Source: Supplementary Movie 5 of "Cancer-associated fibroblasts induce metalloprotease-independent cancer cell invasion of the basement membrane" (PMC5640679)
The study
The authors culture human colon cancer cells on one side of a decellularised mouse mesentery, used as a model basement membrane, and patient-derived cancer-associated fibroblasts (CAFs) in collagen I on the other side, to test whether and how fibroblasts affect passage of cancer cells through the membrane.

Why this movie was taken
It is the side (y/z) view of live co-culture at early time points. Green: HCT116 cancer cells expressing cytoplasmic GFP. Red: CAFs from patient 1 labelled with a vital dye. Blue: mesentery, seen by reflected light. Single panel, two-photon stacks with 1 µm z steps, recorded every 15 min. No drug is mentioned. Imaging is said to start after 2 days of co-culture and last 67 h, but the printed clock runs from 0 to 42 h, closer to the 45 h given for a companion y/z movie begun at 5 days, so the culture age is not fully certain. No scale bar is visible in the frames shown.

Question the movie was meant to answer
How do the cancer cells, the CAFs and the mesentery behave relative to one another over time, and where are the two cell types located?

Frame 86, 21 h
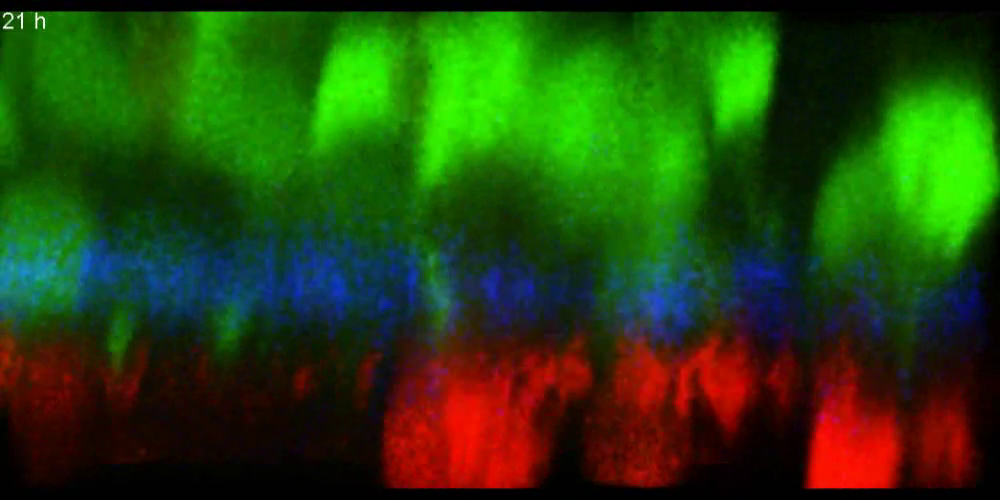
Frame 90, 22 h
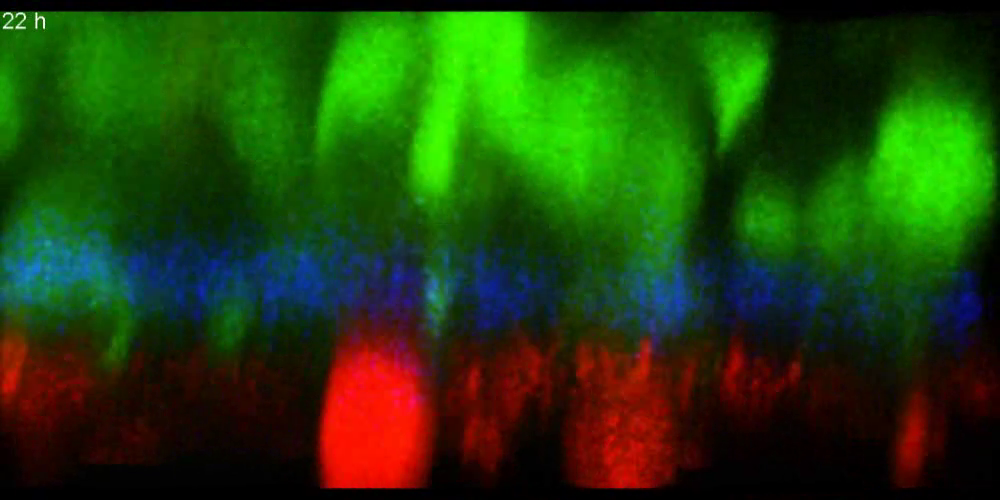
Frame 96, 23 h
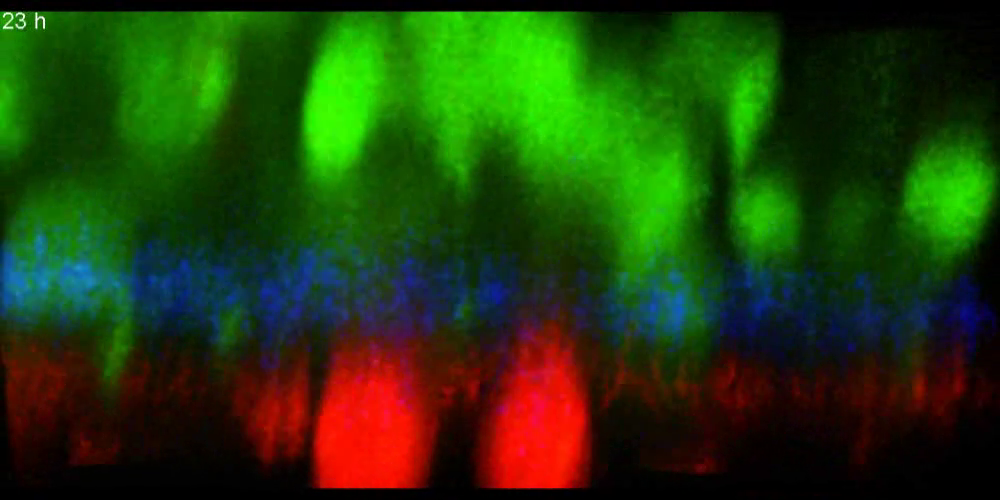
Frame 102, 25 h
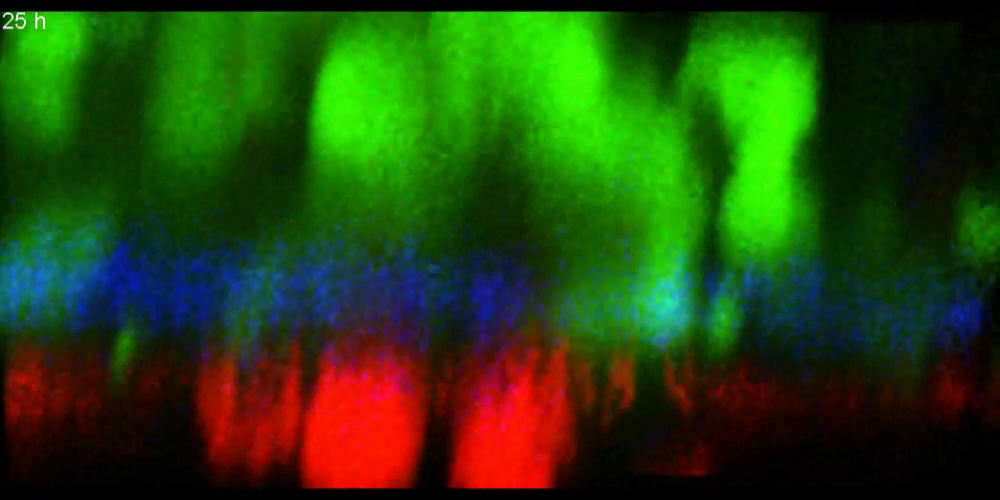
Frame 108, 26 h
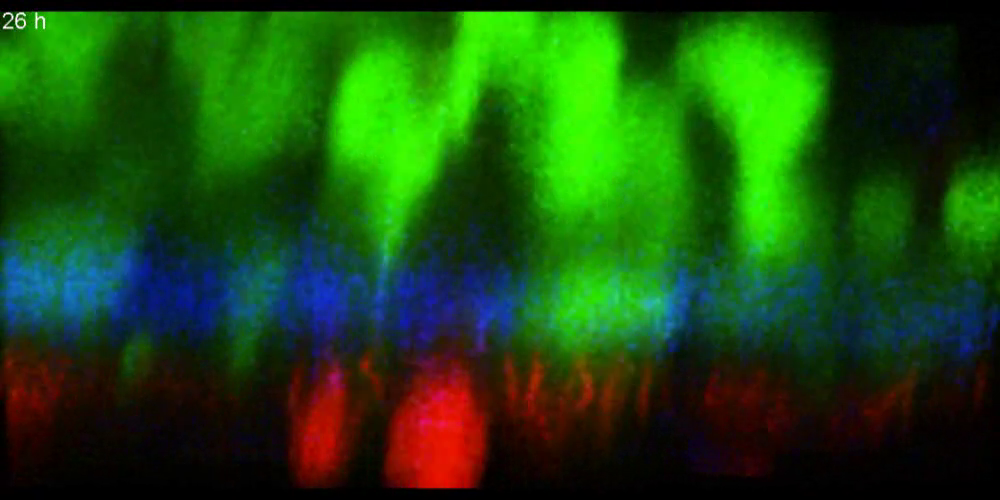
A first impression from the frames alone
Possible slow passage: embedded GFP body, then spikes below it, then a broad GFP layer under the sheet. The notes treat the late GFP layer as a sudden event around older spikes. Across the movie there is a longer sequence: a broad dim GFP body overlaps the upper mesentery at the far left for many hours and is largely gone by about 31 h; a spike protrudes below its right edge from about 19 h and a second lies nearby; from about 39-41 h a flat GFP layer occupies the underside between and around the two spike positions. Inference: a slim process may hold the far side while the body transfers slowly or through neighbouring planes, unlike the fast bulky entries that keep reversing. The hours between loss of the body and appearance of the layer are a gap in the evidence, and no nucleus is tracked.

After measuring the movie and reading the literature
Cell body leaves; its foot-like spike stays
In one side view, a cancer cell body sitting in the membrane fades from view while a thin foot beneath it stays for about a day, and a green layer that appears hours later under the membrane cannot be traced to that cell.

The idea was that a cancer cell at the far left holds the far side of the mesentery with a slim process while its body slowly follows. The deciding test, tracing one cell through neighbouring planes, cannot be run: only one reslice is published and no nucleus is labelled. I measured what this plane can show, after correcting a drift of over 100 pixels.

The parts are real, at one site. A broad dim body lies in the sheet, strongest around frames 75-98. A spike appears below at frames 75-78 and is present in 71 of 72 distinct images to the end, about 24 h. The second spike is older, over 35 h. A flat layer appears late.

The order does not show passage. The spike emerges beside the bright body. They are well linked in 6 of 7 images at frames 89-98. In the next 27 of 27 images, frames 99-130, the link falls below 0.6 of spike intensity; an obvious crossing cell scores 0.78-1.00 in 11 of 11. The body then fades from the plane. I first read this as upward retreat. A further test went against that: green falls above the sheet as well as inside it, and the depth peak wavers before shifting up. The body may have left sideways. Green below also falls, so nothing visible is transferred while it goes. A weak patch remains in the sheet until about frame 145; the empty interval before the layer is 4-5 h.

The layer arrives in one recorded step at frame 164, at 6.6 SD, and falls to 2.0 SD by frame 170. Its first excess touches spike A on the left, then extends toward the second spike. That suits a lateral or out-of-plane arrival, but also a new process from the later cell above, whose legs end at both spike sites. A splice is unlikely because mesentery texture is unchanged, though left red also changes and frames repeat unevenly.

The full sequence repeats in none of the one other side view; underside objects there also appear abruptly. The paper counts protrusions through the membrane and puts translocation later; its figure of this field hides these spikes and shows no layer. In the nearest work I opened, protrusions precede the body, persist and can retract.

What remains is small: two long-lived spikes in one field, one outlasting the visible body it briefly joined. Whether it is alive, whose it is, and why it stays are untested.

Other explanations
(1) Slow passage of the embedded body through neighbouring planes, spike A as foothold (about 12%). For: body and spike are linked in 6 of 7 images at 89-98; the body leaves the plane, so it could cross unseen; the layer's first excess touches spike A. Against: no underside gain while the body goes, isolated spike in 27 of 27 images, no body at 146-163, one-step arrival and fading.
(2) The later upper cell (frames 140-170) spreads a flat process below through both spike sites (about 15%). For: its legs end at both sites and the layer spans them; spike B link 0.70-0.98 at frames 157-170. Against: the first excess is largest left of spike A; the upper cell is brighter, not dimmer, at 164-165.
(3) Layer is a plane shift or display artefact (about 8%). For: left red also changes, repeated frames, upper cell brightens in step. Against: blue and other green regions are ordinary.
(4) Spikes are shed fragments or GFP trapped in holes (not excluded; overlaps the main reading). For: spike A isolated at 99-130. Against: it changes shape and doubles.
Lateral arrival from the left is only a lead: a small GFP spot at x 40-60 at frames 157-158 (+8, +23) is gone at 160 (-3).

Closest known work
Nearest opened: PMC10605924: cancer cell protrusions cross the basement membrane before the body, persist through crossing, and can retract. Same: slim process precedes any body. Different: there the body follows; here the visible body leaves while the process stays about 24 h. PMC5640679 (source, opened): counts such protrusions in this system, without timing. PMC3448630 (opened): neutrophils prefer weak basement-membrane regions; a parallel for site preference only. PMC8394122, PMC4741718 (search abstracts only): protrusions as precursors of invasion. Left as new: only lifetimes of two spikes in one field, and the body/spike mismatch at one of them.

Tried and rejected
Upward retreat of the body: not established, because green above fell too. Global jump at the layer's onset: not found in blue or other green regions, though left red changed. Red bleed-through as source of the layer: red did not rise. An isolated-spike measure before frame 75 is meaningless, as no spike exists. Sudden rises and falls of underside GFP are also common in Movie 7, so abruptness alone needs no special mechanism. Two requested supplement pages could not be shown. One search for earlier mesentery invadopodia work found nothing relevant.

